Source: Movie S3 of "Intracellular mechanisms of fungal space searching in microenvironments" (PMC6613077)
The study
The authors film live hyphae of the filamentous fungus Neurospora crassa by laser-scanning confocal microscopy, on agar and inside PDMS microfluidic structures, and examine what the microtubules and the Spitzenkörper (a vesicle assembly at the hyphal tip) do as hyphae grow with or without physical obstacles.

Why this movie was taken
It belongs to the control part of the work, describing growth without constraint. According to its caption, the hypha grows on an open agar surface. The strain carries GFP-tagged β-tubulin (Bml-sGFP, FGSC 9519), so microtubules fluoresce. Left panel: microtubule signal, shown in green, with dimmer signal appearing blue. Right panel: the same field in transmitted light (the caption calls it phase-contrast), showing the hyphal outline and vesicle traffic. No Spitzenkörper dye is mentioned for this movie. 21 frames; no clock is printed and the frame interval is not given. Scale bar 5 µm in each panel.

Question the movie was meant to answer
How are microtubules arranged near the tip of a hypha growing without obstacles, and how does that arrangement behave over time as the hypha grows?

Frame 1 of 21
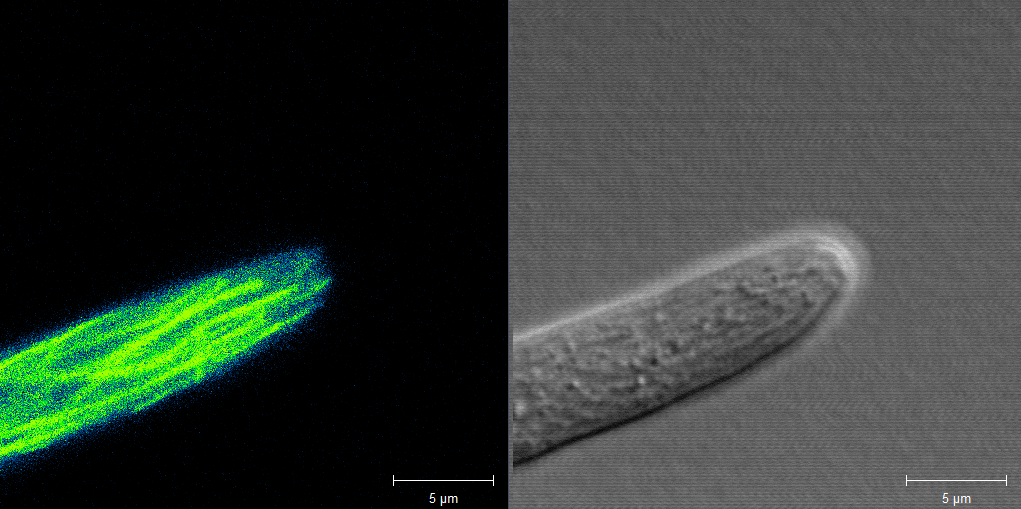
A Neurospora hypha extends only at its apex. Motors carry secretory vesicles forward, where they gather in the Spitzenkörper, a supply centre just behind the tip; from there they fuse with the apical membrane and deliver new membrane and wall-building enzymes, while turgor helps push the dome outward. In filamentous fungi, microtubules are the long-range tracks for this traffic and also position nuclei and other organelles; actin handles the last step near the membrane. GFP on β-tubulin reports both polymer, as filaments, and unassembled subunits, as haze. The movie asks how this array keeps its arrangement while an unobstructed tip keeps moving, giving the baseline for hyphae that meet walls.

At the start the hypha is strongly polarized, about 5 µm wide and tapering to a rounded apex. Its microtubules run mostly lengthwise, gently wavy and overlapping, so the thicker strands are probably several filaments together. Most fade out within the last few micrometres, although one reaches the apical edge, to one side of the dome. The rest of the dome holds mainly diffuse tubulin, probably free subunits plus out-of-focus filaments. In transmitted light, organelles and vesicles pack the cytoplasm behind the tip; no Spitzenkörper can be identified with confidence. Growth itself cannot be judged from one frame.

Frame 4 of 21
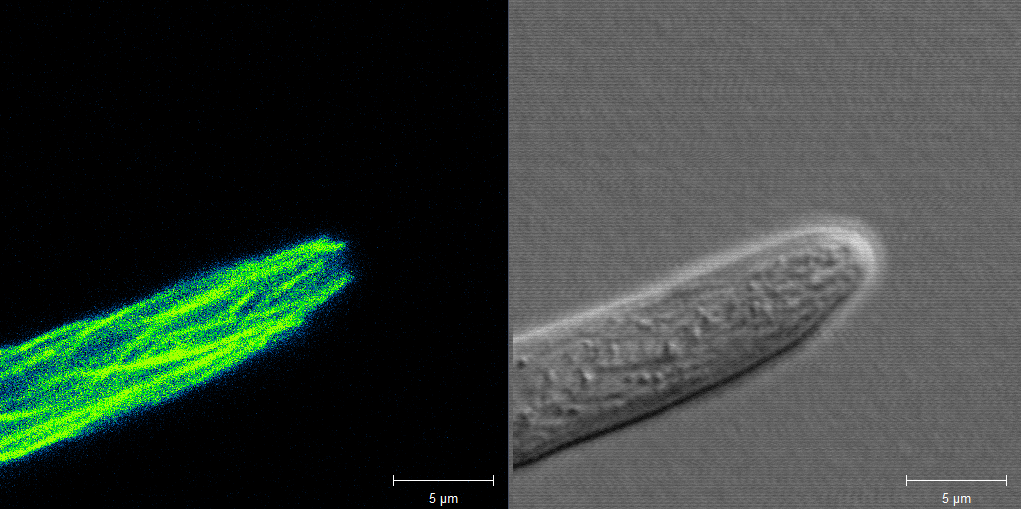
The hypha is now visibly growing, and its microtubules are filling the new apical space faster than the tip makes it. The apex advances by roughly 1 µm with its tapered shape intact. Over the same frames, the front of one microtubule bundle moves about 4 µm forward along the flank of the dome that held only haze at the start, reaching the apical edge. That steady advance probably reflects tubulin adding at plus ends, although forward sliding of the bundle, or filaments entering the focal plane, could contribute.

Filaments now reach the edge on both sides of the dome, with a dimmer zone between them at the very front. A Spitzenkörper could sit there, but nothing here identifies it. Behind the dome, individual strands shift while the array stays lengthwise, so the tracks are remodelled without losing polarity. Organelles also change position between frames, consistent with transport or bulk cytoplasmic flow.

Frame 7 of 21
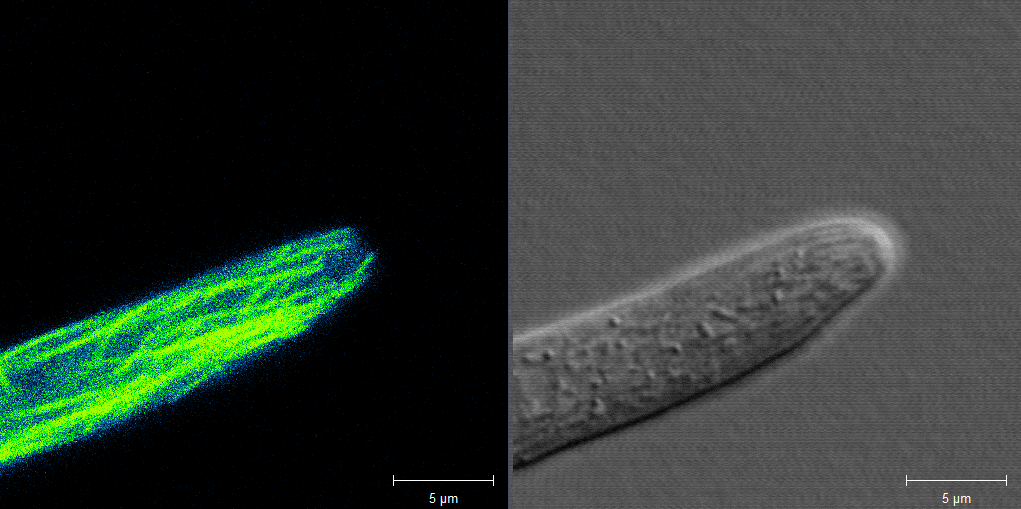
Microtubule ends at the growing tip are being lost and replaced individually, while the array as a whole keeps up with the apex. The hypha advances roughly another 1 µm with its shape unchanged. The bundle that had reached the edge on one flank holds there at first, then its visible front drops back about 1.5 µm, leaving tubulin haze; by now thinner, dimmer filaments reach forward there again. That loss and return suggests dynamic instability, plus-end shrinkage followed by regrowth or replacement, although filaments moving through the focal plane could look similar.

On the opposite flank, a filament curves along the dome and stays near the apical edge throughout, so the two sides turn over independently. Behind it, strands gather into a broader, brighter bundle, probably by overlap or added polymer. The filament-poor pocket just behind the apex is wider now, but still not diagnostic of a Spitzenkörper. Vesicle supply therefore need not depend on any single track.

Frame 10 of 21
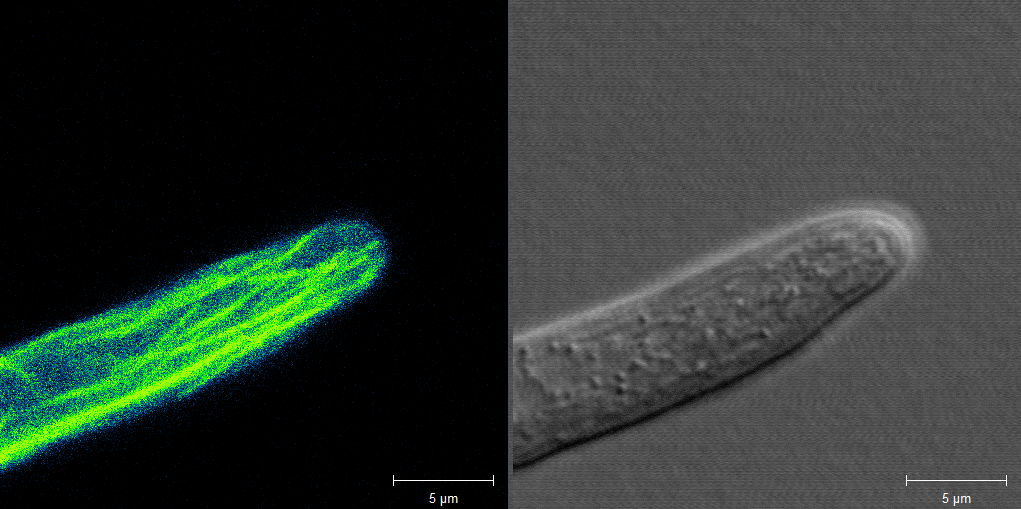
The microtubule array has swapped sides at the tip. On the flank where filaments had just regrown, they still reach the front one frame later. Then their visible ends drop back about 2.5 µm over the next two frames, leaving a wide zone of tubulin haze. On the opposite flank, the bright bundle's front pushes forward about 3.5 to 4 µm and approaches the apical edge, separating into distinct strands. Loss and advance run at similar paces, a little over 1 µm per frame and several times faster than the apex. Both fit plus ends switching between shrinkage and growth, though sliding or focal shifts remain possible.

The apex still gains roughly 1 µm with no clear turn, so over this short span growth tolerates a lopsided set of tracks. Probably vesicles pooled at the tip, plus the remaining tracks, buffer the supply.

The filament-poor pocket partly fills, then a larger one opens off-axis, so it looks more like a gap left by filament turnover than a footprint of the Spitzenkörper. A different clearing, about 2 µm across, has come into view some 17 to 18 µm behind the apex, and microtubules pass around it as if something bulky fills the space.

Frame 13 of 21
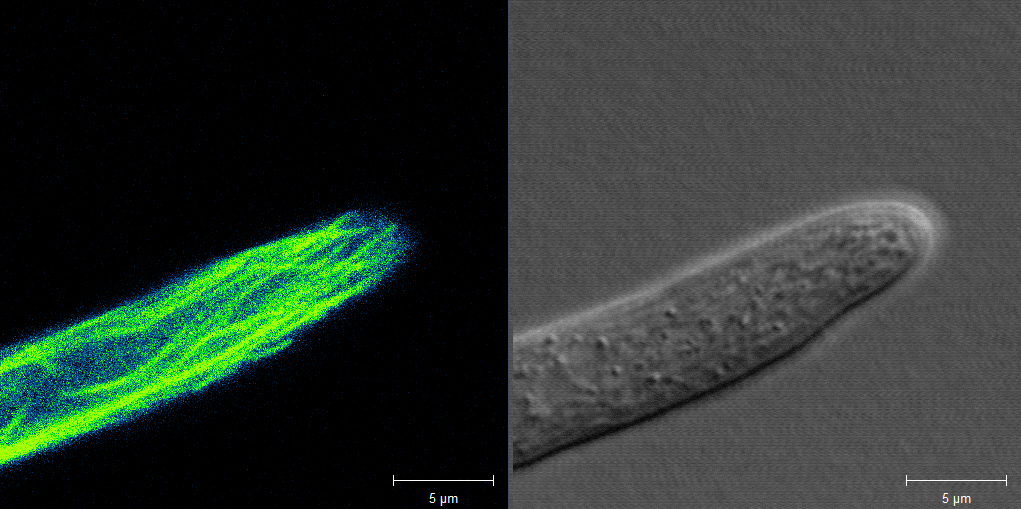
The microtubule array is swinging back toward balance: the flank that lost its filaments is being recolonized while the opposite side pulls back a little. On the depleted flank, the visible front advances in every frame, by about 2.5 µm in total and fastest at the end, while the apex gains about 1 µm. By now it has split into at least two strands near the dome's edge, filling most of the off-axis gap and strengthening the view that turnover made it. Plus-end growth is the likely cause, although sliding or focal shifts could contribute.

The opposite flank's strands stay at the edge at first, then their front drops back roughly 1.5 µm in one frame. Central filaments still reach far forward but look dimmer, leaving mostly haze at the very front.

The hypha keeps its tapered apex and general heading, so these swings probably average out in vesicle delivery. Granules again change position right up to the tip, but no Spitzenkörper is resolved.

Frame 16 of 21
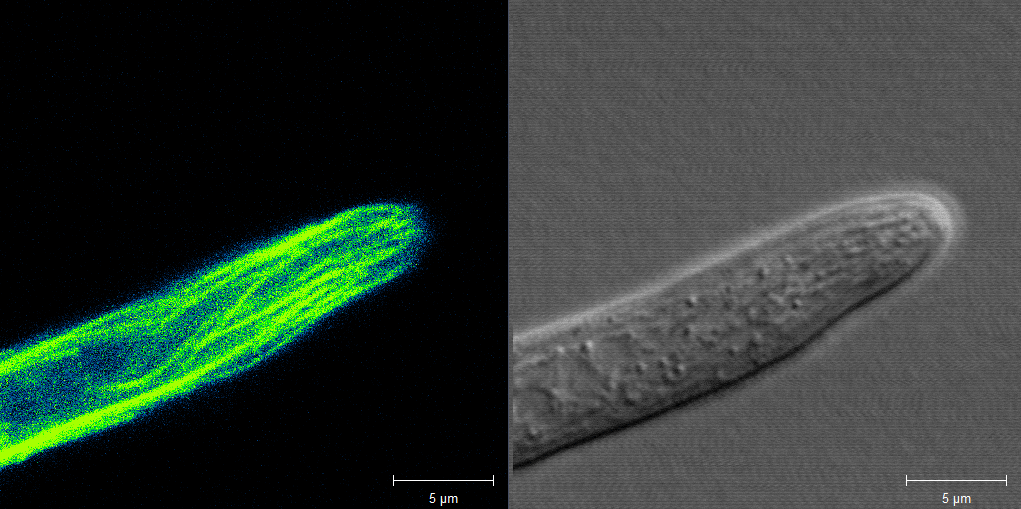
The tip's microtubule array is now close to even again, with several strands fanning into the dome and running near both flanks. On the flank being refilled, the front gains about 2 µm while the apex gains about 1 µm, so these filaments catch up with the edge and by now curve along the dome. The opposite flank's front recovers within one frame, then stays far forward as thinner strands. Between them, one filament advances about 2 µm to touch the apical edge, but one frame later none reaches that spot. Such brief contact fits plus-end growth followed by shrinkage, though the filament could also have left the focal plane.

So apical contacts are short-lived while the lengthwise arrangement persists. In transmitted light, some cytoplasmic contents near the tip now form lengthwise rows parallel to the microtubules, consistent with organelles, perhaps mitochondria, lying along these tracks. Farther back, strands remain concentrated along the sides around the filament-poor zone. In transmitted light, a smooth rounded body almost 2 µm across lies inside it, and both move forward while keeping about 17 to 18 µm behind the apex. A large organelle carried along with the growing tip, probably a nucleus or vacuole-like compartment, is therefore the likely reason microtubules detour there.

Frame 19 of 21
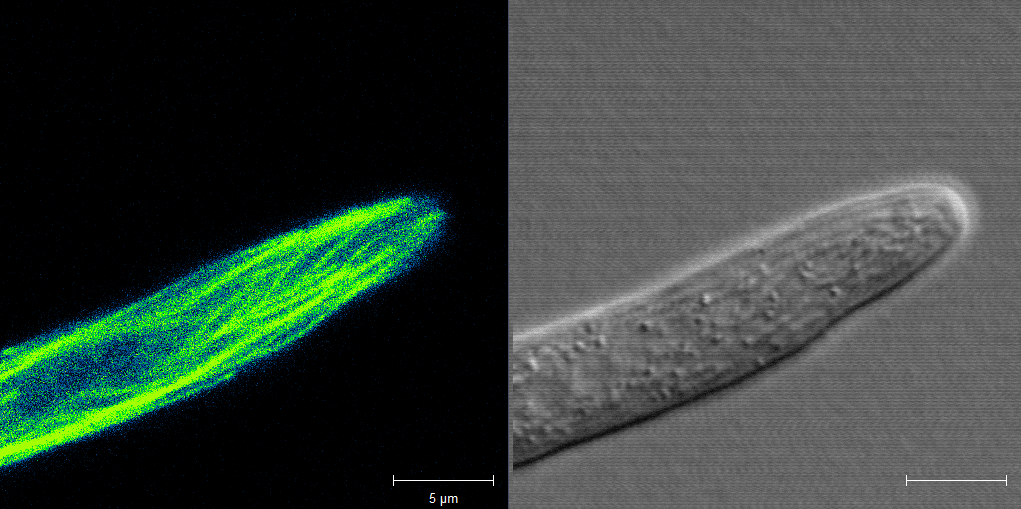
The tip keeps growing while its microtubule contacts turn over one by one, and at one point nearly all of them withdraw together. The apex gains about 1 µm. A filament between the flanks first extends to within about half a micrometre of the apical edge, then its visible front falls back by roughly 0.7 µm in the next frame. In that same frame one flank loses the thin strands that curved ahead of its bundle, while the bright bundle itself holds its ground, leaving mostly tubulin haze and a faint apical fragment in the dome. That bundle then pushes forward more than 1 µm in one frame, and a short filament now touches the apex. The opposite flank's strands retreat early and still stop short of the edge.

This fits plus ends switching quickly between shrinkage and growth, though focal shifts could mimic it. Since the dome keeps its shape, vesicles already pooled at the tip probably bridge such gaps.

The organelle rows seen earlier are now less distinct among scattered granules, so any alignment with microtubules was weak or brief. The filament-poor zone farther back persists and still advances at the tip's pace, fitting large organelles carried with the cytoplasm better than chance turnover.

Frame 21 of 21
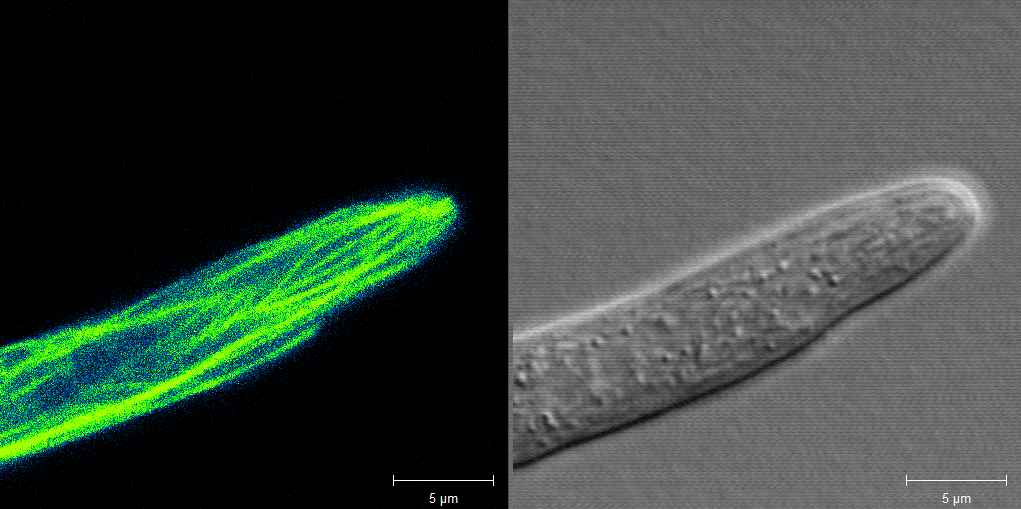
The tip rebuilds its microtubule contacts at once, ending the movie with strands converging on the growing apex. The apex gains about 0.7 µm, while the flank bundle whose front stopped short advances about 2 µm and joins the short apical filament in a bright concentration at the very front. The opposite flank's strands also recover ground, so no clear pocket remains, further evidence that the earlier ones were turnover gaps. Plus-end growth from both sides probably does this, although sliding or focal shifts could contribute.

Farther back, a strand hugging the side of the hypha advances about 4.7 µm in two frames, roughly seven times the tip's advance, and ends where the wall bends at a slight shoulder. That bend was laid down earlier and has stayed in place while the tip grew away from it, with no local bulging, so the strand is probably following an old contour rather than marking a new branch. The filament-poor zone still lies about the same distance behind the apex, although strands now cross into its front edge, consistent with microtubules closing in around moving organelles.

Overall, unobstructed growth keeps a persistently lengthwise, tip-directed array built from individually short-lived contacts. The tip holds its heading throughout, so polarity seems to lie in the ensemble, probably with the unresolved Spitzenkörper, rather than in any single track.

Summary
A Neurospora hypha grows by adding membrane and wall at its apex. In filamentous fungi, microtubules are long-range tracks that carry secretory vesicles toward the tip, and actin and the Spitzenkörper handle final delivery. Here the apex advanced about 7 µm over 21 frames, at an even pace of about 0.35 µm per frame and within about 4° of a straight course. No interval is given, so rates are per frame only.

At frame 1 most filaments stopped short of the front. By frame 4 they reached both sides of the dome. One flank lost and regained its ends by frame 7, then lost them again by frame 10 as the opposite flank filled. The depleted flank was recolonized through frames 13–16. Between frames 16 and 19 nearly all contacts briefly withdrew, and by frame 21 strands converged at the apex. Plus-end growth and shrinkage probably drove these changes, although sliding or focal shifts could contribute. Growth continued throughout, so vesicles pooled at the tip and the remaining tracks probably bridged the gaps.

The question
Microtubules run mainly lengthwise, gently wavy and often bundled. They extend into the dome, where some curve along its edge and a few touch the apex. This arrangement moves forward with the tip, while individual ends advance and retreat by 1–5 µm within a few frames. In frames 1–4 a bundle front moved about four times as far as the apex. That ratio resembles plus-end comets in other Neurospora hyphae, which move about fourfold faster than the hypha elongates [PMC3741187].

The movie answers the arrangement part clearly: frames 1, 7, 16 and 21 show the lengthwise array, and frame 21 shows convergence at the tip. It answers the dynamics partly. Frames 4–13 show the flanks alternating, and 16–21 show withdrawal and recovery. One optical plane, no plus-end marker and no interval leave mechanism and speed open; polarity cannot be assumed either, because plus and minus ends are both reported at Neurospora tips [PMC5133687]. Any relation to the Spitzenkörper is unresolved.

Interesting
1. The apex kept its heading while its microtubules were lopsided (frames 7–13), so short-term direction may not depend on track symmetry. I am moderately confident for this hypha. Correlating left–right tubulin imbalance with later turning, with a labelled Spitzenkörper and in many hyphae, would test it.

2. A strand hugging one side ran about 4.7 µm in frames 19–21 and ended at a shoulder in the wall. The shoulder is already visible in frames 7 and 13 and stays fixed while the tip moves on, and another strand ran along the same stretch in frames 13–18. So the strands probably follow an old contour; an early branch is unlikely, though not excluded. Longer filming with markers for polarity and exocytosis would decide.

3. A filament-poor zone comes into view by about frame 8 and then travels with the hypha, staying about 17–18 µm behind the apex, with a smooth rounded body almost 2 µm across inside it. The co-movement is clear; the organelle's identity is a guess. Nuclei are reported about 12 µm behind Neurospora tips [PMC5133687], whereas prevacuolar compartments, which ride the bulk flow of cytoplasm, start about 25 µm back [PMC10124863]. Z-stacks with labelled nuclei and vacuoles would test this.

